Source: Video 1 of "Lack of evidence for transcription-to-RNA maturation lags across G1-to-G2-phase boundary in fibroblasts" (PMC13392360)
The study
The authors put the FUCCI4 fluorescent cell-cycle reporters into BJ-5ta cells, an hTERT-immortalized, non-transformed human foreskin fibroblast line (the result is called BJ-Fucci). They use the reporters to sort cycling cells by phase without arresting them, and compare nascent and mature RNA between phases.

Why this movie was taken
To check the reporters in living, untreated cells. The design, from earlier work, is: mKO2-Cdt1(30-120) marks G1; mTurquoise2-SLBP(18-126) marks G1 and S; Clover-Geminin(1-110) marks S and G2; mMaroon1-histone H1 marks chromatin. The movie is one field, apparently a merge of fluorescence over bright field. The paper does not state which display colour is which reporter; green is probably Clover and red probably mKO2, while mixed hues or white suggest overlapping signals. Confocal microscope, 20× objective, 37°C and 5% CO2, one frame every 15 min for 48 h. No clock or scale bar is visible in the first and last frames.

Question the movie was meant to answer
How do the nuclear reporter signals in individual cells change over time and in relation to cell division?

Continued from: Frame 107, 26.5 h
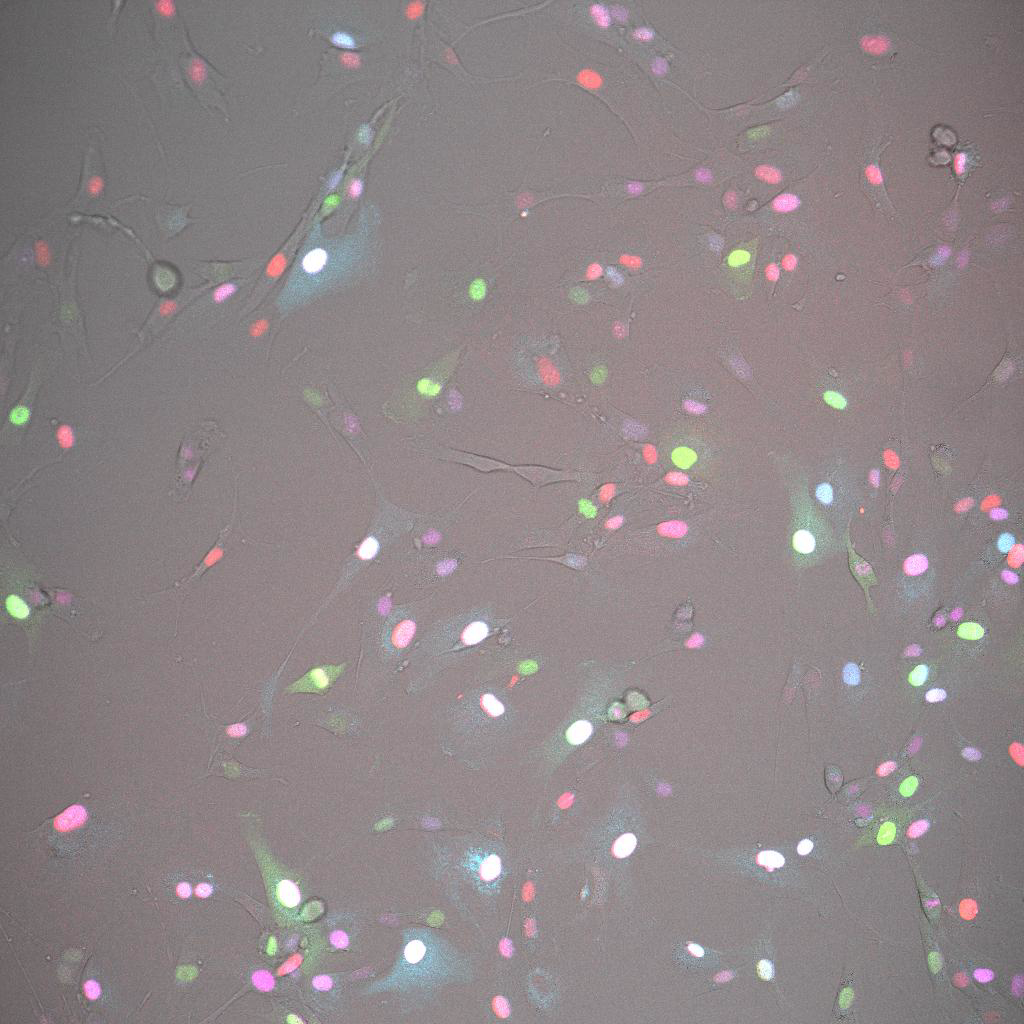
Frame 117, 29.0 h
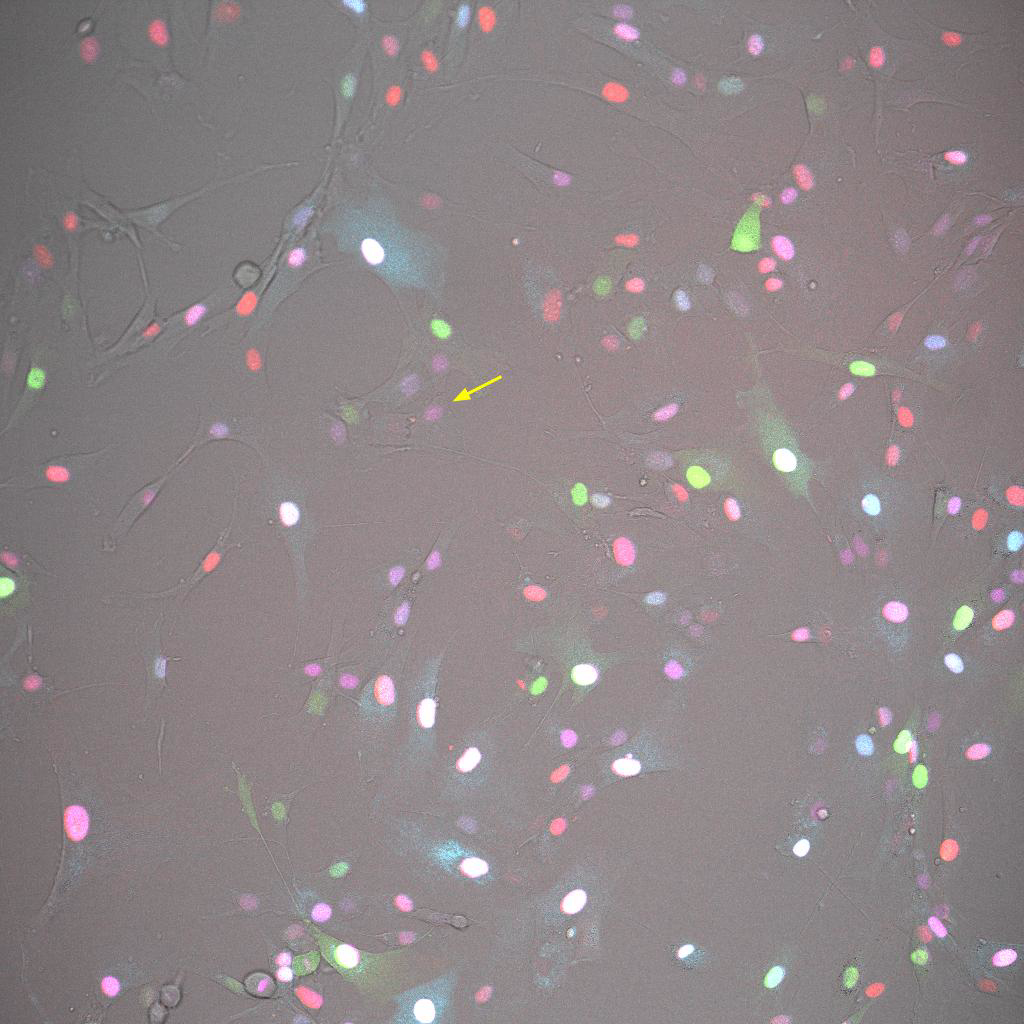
Several cells finish mitosis and their daughters enter G1, showing that Geminin falls quickly but the G1 reporters return slowly. The central Geminin-positive fibroblast with nuclear signal at 26.5 h has Geminin throughout by 26.8 h, narrows to a spindle and dims by 27.2 h. At 27.5 h two separated chromatin masses lie in a cell without Geminin, and one daughter is marked by the authors' arrow. Through 29.0 h the pair keep an unchanging, essentially pure probable H1 signal, with no detectable Cdt1 or SLBP, presumably because a reporter whose destruction has stopped must still be resynthesized.

Toward the lower right, Geminin fills a cell by 27.2 h, remains strong as it contracts at 27.8 h, and is almost gone by 28.0-28.2 h. This delay fits Geminin surviving nuclear envelope breakdown until APC/C acts on it, probably around anaphase. The early-mitotic spindle cells of 26.5 h also divide, with doublets at 27.2 h.

At 29.0 h, Geminin abruptly fills an upper-right cell, probably entering mitosis, while a rounded lower-left cell shows bar-like, probably H1-marked chromatin, suggesting a metaphase plate.

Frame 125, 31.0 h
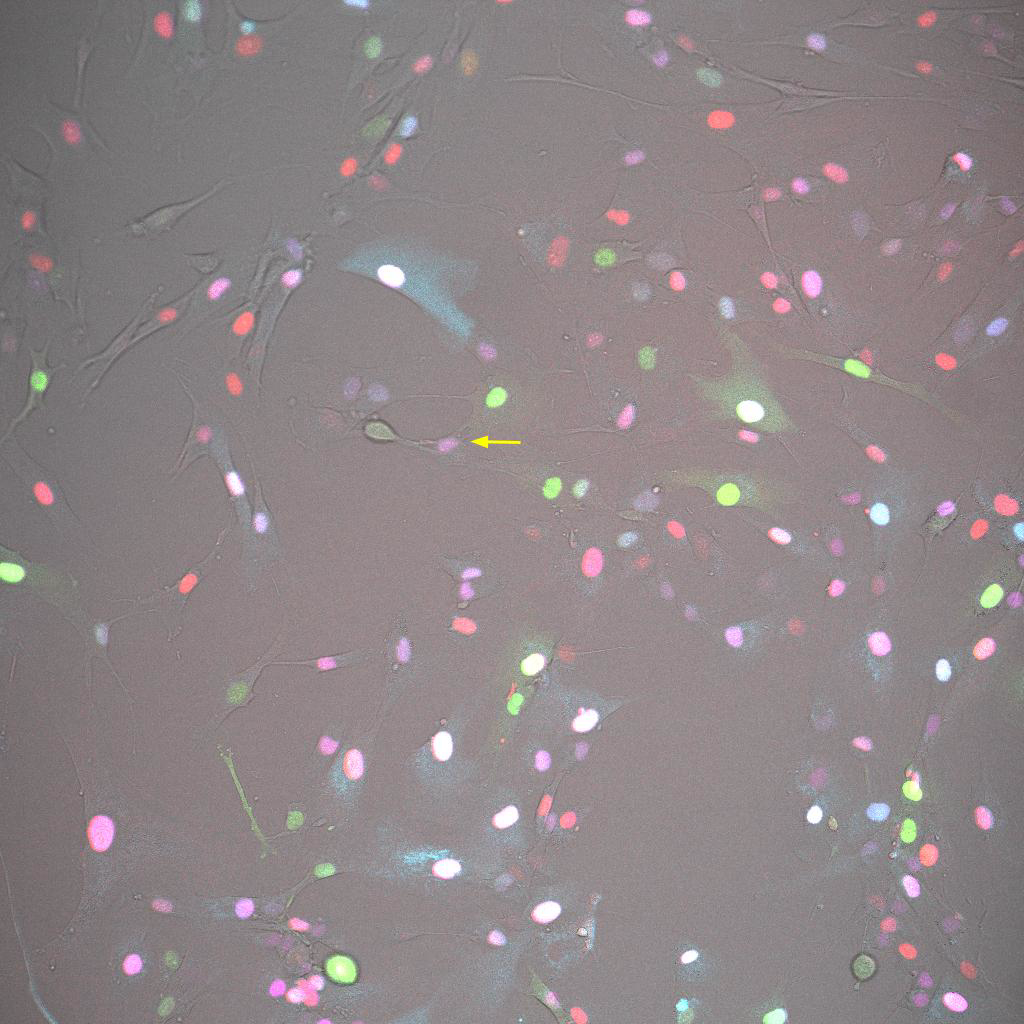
The Geminin-filled upper-right cell of 29.0 h completes mitosis. It contracts while still bright until 29.5 h; at 29.8 h a small rounded doublet holds only dim Geminin, and by 30.0 h it is gone, again fitting rapid APC/C-driven destruction. Weakly labelled cells follow the same course: near the top, a faint Geminin-positive cell is round by 30.0 h and a doublet at 30.2 h, while another beside the arrowed daughter rounds up by 31.0 h. The arrowed daughter, 3.5 h old, still shows mainly probable H1; from about 30.2 h a weak SLBP signal joins it, while Cdt1 stays hard to detect.

At lower left, a very bright overlap cell pulls away from its own long process, which snaps off near 29.2 h and lies there as a thin strand without a visible nucleus. The cell floods with Geminin at 30.5 h and is round by 30.8 h. The strand keeps its diffuse Geminin-channel signal, so it is probably a severed piece of cytoplasm, and diffuse signal alone does not prove mitosis.

Centrally, the Geminin-dominated nucleus that probably cleared Cdt1 near 18.8 h keeps the same composition, as does a bright neighbour with Geminin haze. The first shows no SLBP, so its S and G2 cannot be told apart.

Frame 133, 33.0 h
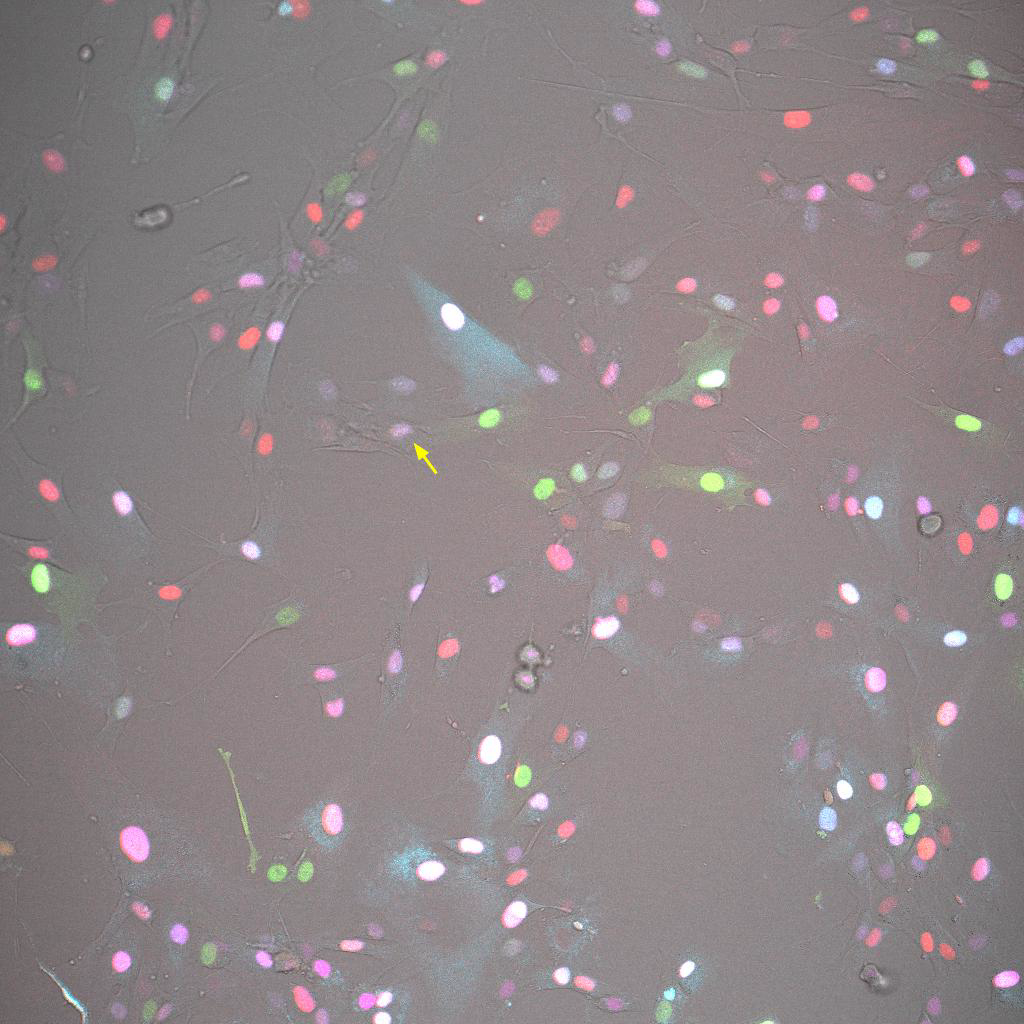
Geminin survives mitotic entry and is lost only as chromosomes separate, which one central-lower fibroblast shows almost step by step. Its very bright overlap nucleus is intact at 32.0 h. By 32.2 h Geminin fills the cell around a probably H1-marked chromatin mass, so the envelope has opened. At 32.8 h the round, Geminin-filled cell holds a bar of chromatin, probably a metaphase plate. By 33.0 h two rounded daughters lie on either side of that plane, with chromatin but little Geminin. Loss within about 15 min suggests that APC/C was restrained until the spindle checkpoint was satisfied. The nucleus kept its strong overlap until mitosis, so Geminin with abundant H1 may mimic S phase.

The round lower-left Geminin cell also loses its signal between 31.2 and 31.8 h, while the severed strand it left behind keeps its own; destruction is confined to the dividing cell. The weakly labelled cell beside the arrowed daughter is a doublet at 31.2 h and flattens by 31.8 h.

The arrowed daughter, 5.5 h old, has brightened as SLBP returns, and any Cdt1 it has regained is weak. The central Geminin-dominated nucleus stays intact, still between its G1/S switch and mitosis.

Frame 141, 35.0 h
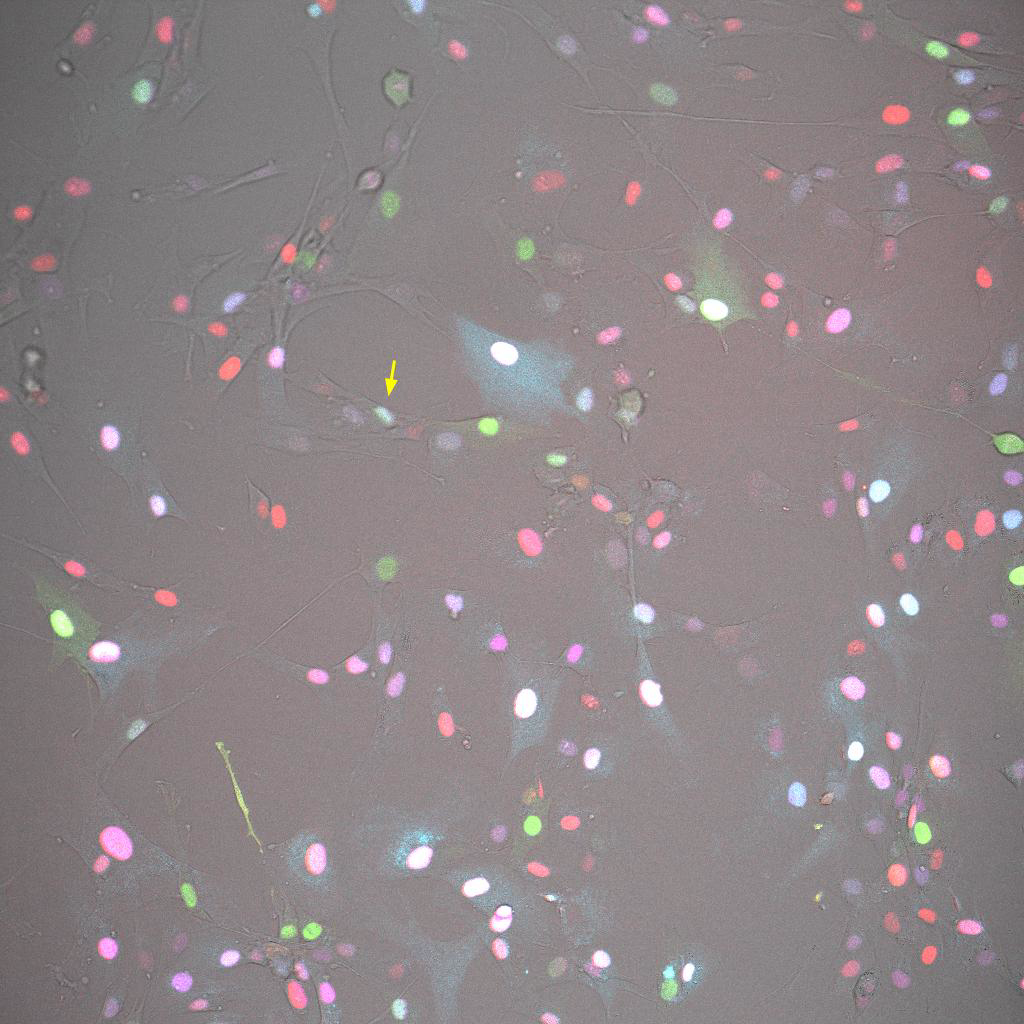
The arrowed daughter probably leaves G1 about 6.5-7 h after its birth. Until about 33.2 h its nucleus combines H1 with SLBP and probably a little Cdt1. The Cdt1-sensitive part then falls by about a third within an hour, and Geminin climbs from 34 h to dominate the nucleus by 35.0 h, as expected if Cdt1 is destroyed while SLBP stays. This order matches other cells, although Cdt1 is so weak here that the exact lag cannot be measured.

The Geminin-dominated fibroblast beside the haze-filled overlap cell enters mitosis, about 15 h after it probably cleared Cdt1. Geminin fills it by 33.8 h, stays bright as it contracts at 34.0 h and persists more dimly in a round doublet at 34.2 h, before disappearing by 34.8 h. Geminin can thus slightly outlast chromosome separation. A lower-right cell floods by 33.2 h and loses Geminin between 34.0 and 34.2 h.

The doublet of 33.0 h spreads into two separating, Geminin-free daughters with strong H1. Geminin-filled cells now near the top and right edge are probably in mitosis, continuing the asynchronous divisions.

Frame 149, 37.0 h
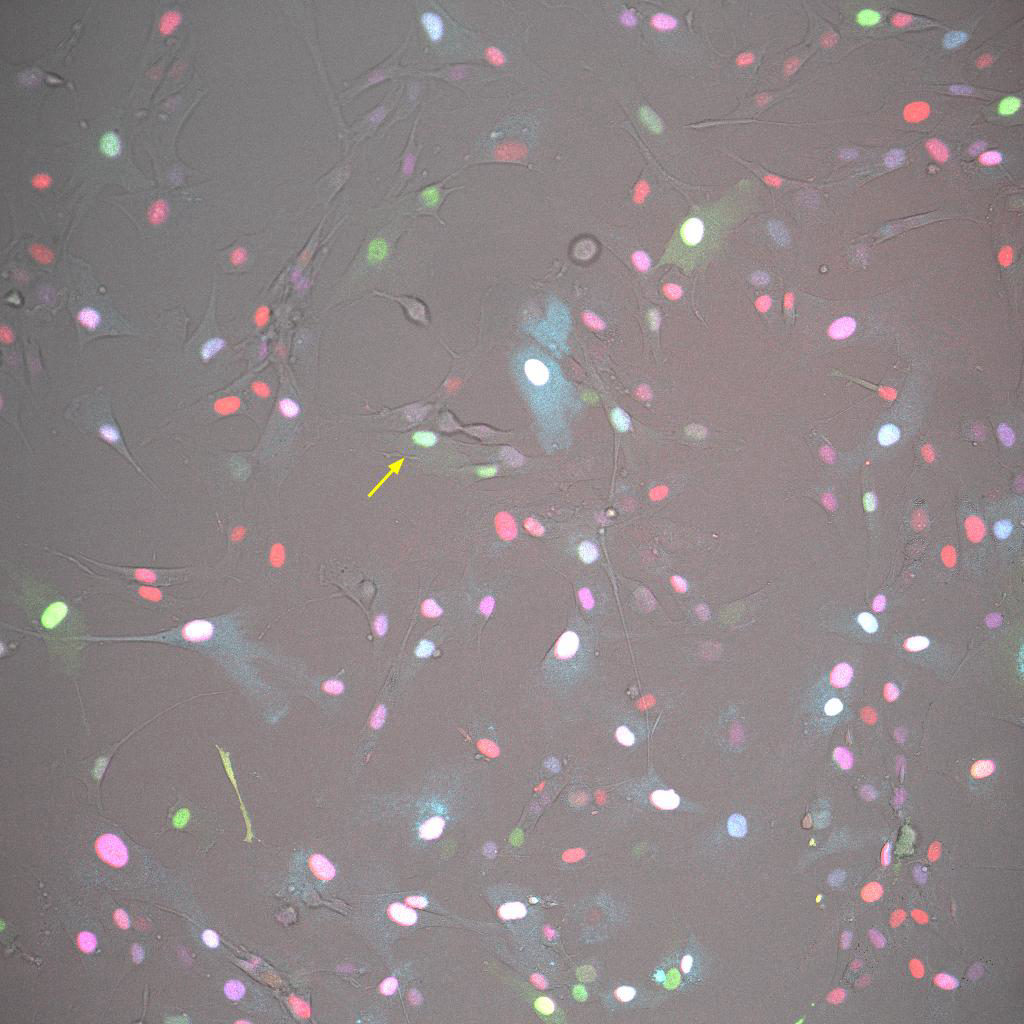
The arrowed daughter is moving further into S phase. Its nucleus becomes clearly Geminin-rich by 37.0 h but stays pale, probably because SLBP persists. A sustained Geminin rise about 9 h after birth strengthens the G1-exit reading and implies that APC/C-Cdh1 stays off.

Its strongly Geminin-positive neighbour reaches the opposite switch. Geminin fills that spindle-shaped cell by 36.0 h and is still present at 36.2 h, but a Geminin-poor doublet has replaced it by 36.8 h and is flattening at 37.0 h.

Two adjacent Geminin-positive cells at lower left, possibly sisters, divide almost together. Both nuclei are intact at 35.2 h and both cells are filled by 35.8 h; one is a doublet at 36.0 h and the other at 36.2 h. Another lower cell still holds Geminin at 36.0 h around bar-like chromatin, probably near anaphase, and leaves Geminin-poor daughters by 36.2 h. A dimmer fibroblast stays round longer, about half an hour, so mitotic duration varies more than the order of events.

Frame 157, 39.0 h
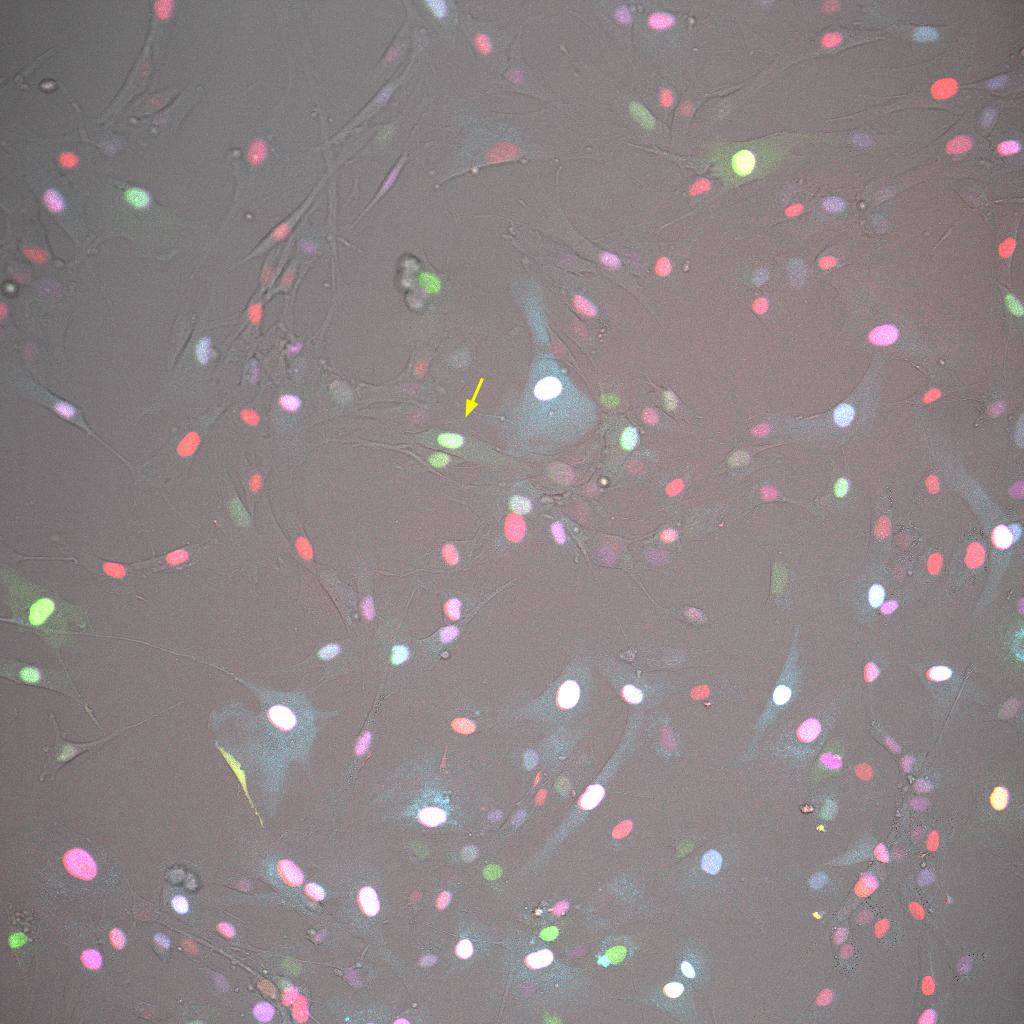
SLBP loss is the clearest switch here. The fibroblast with Geminin haze, upper right of centre, held a near-white overlap at 37.0 h. Its nucleus stays intact but becomes strongly Geminin-weighted by about 38-38.8 h, as expected if SLBP is destroyed when S phase ends. Equally bright overlap cells, including a large crawling one at lower left, keep their mixture, so bleaching is unlikely. The signal I assigned to Cdt1 still overlaps Geminin in this probable G2 nucleus, so part of it may be H1, making my Cdt1-dominated calls less secure.

A lower-left Geminin-positive cell enters mitosis: its nucleus is intact at 37.8 h, Geminin fills the round cell at 38.0 h and dims at 38.2 h, and a Geminin-poor doublet follows by 38.8 h. A weakly labelled central cell goes from round to doublet between 37.8 and 38.0 h.

The arrowed daughter, about 11 h old, remains Geminin-rich and still pale, consistent with continuing S phase. A Geminin-positive companion, possibly its sister, has moved alongside.

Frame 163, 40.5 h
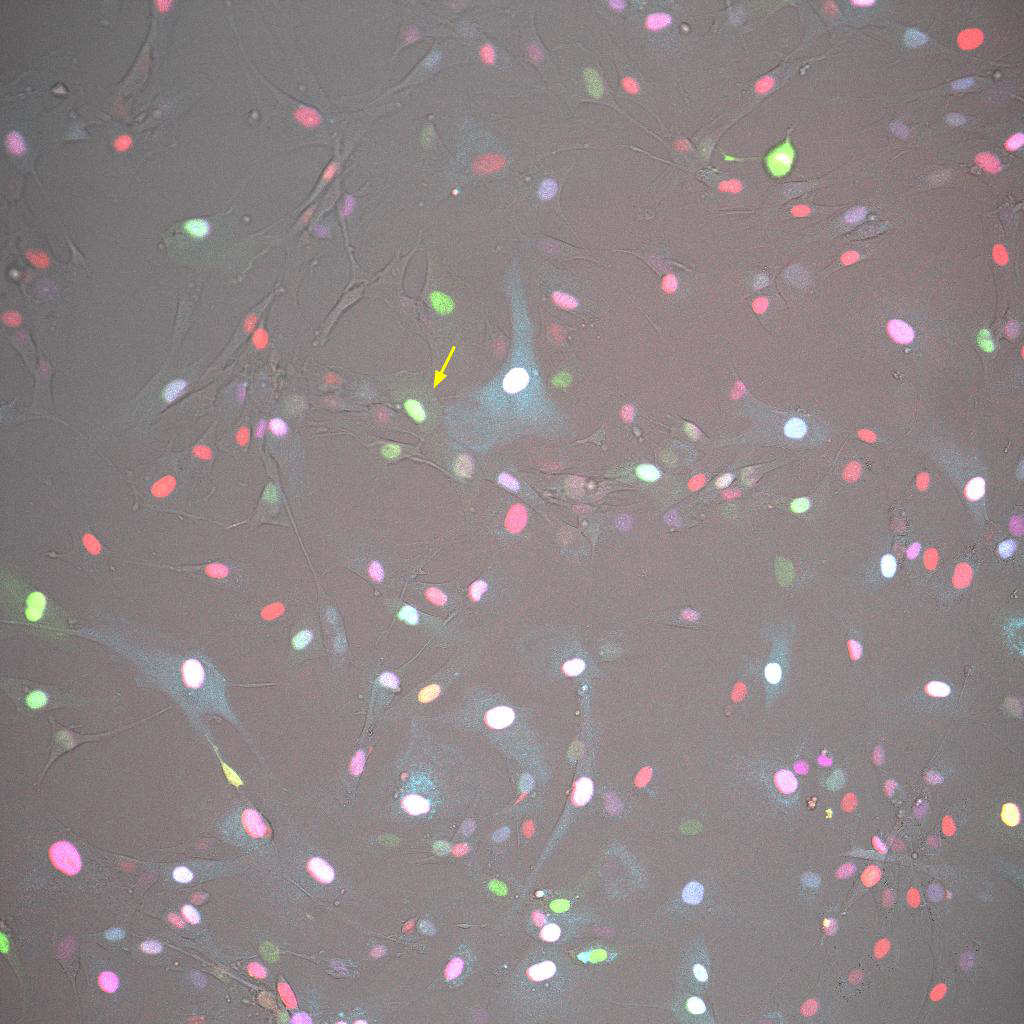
The fibroblast with Geminin haze completes the sequence suggested at 39.0 h. Its nucleus is intact at 40.0 h, Geminin fills the cell body by 40.2 h, and by 40.5 h the cell has contracted around a paler chromatin mass, leaving a thin retraction process. Mitotic entry about 2.3 h after the midpoint of the probable SLBP loss supports reading that earlier shift as the S-to-G2 switch. Geminin remains bright, so APC/C probably has not acted on it yet.

The opposite switch begins in a central-lower nucleus. Its probable Cdt1 signal persists as Geminin builds steadily from about 38.5 h, producing a clear overlap by 40.5 h, so Geminin again rises before Cdt1 is cleared. A nearby SLBP-rich nucleus also gains Geminin, probably in early S phase.

Near the top, a Geminin-filled cell rounds at 38.5 h and becomes a Geminin-free doublet at 38.8 h, whose daughters flatten by 39.8 h, so the rounded cluster there disappears by respreading. In the arrowed daughter, 13 h old, probable SLBP has begun to fall, by roughly 15% since 39.5 h while Geminin stays maximal, which may be the start of its S-to-G2 switch.

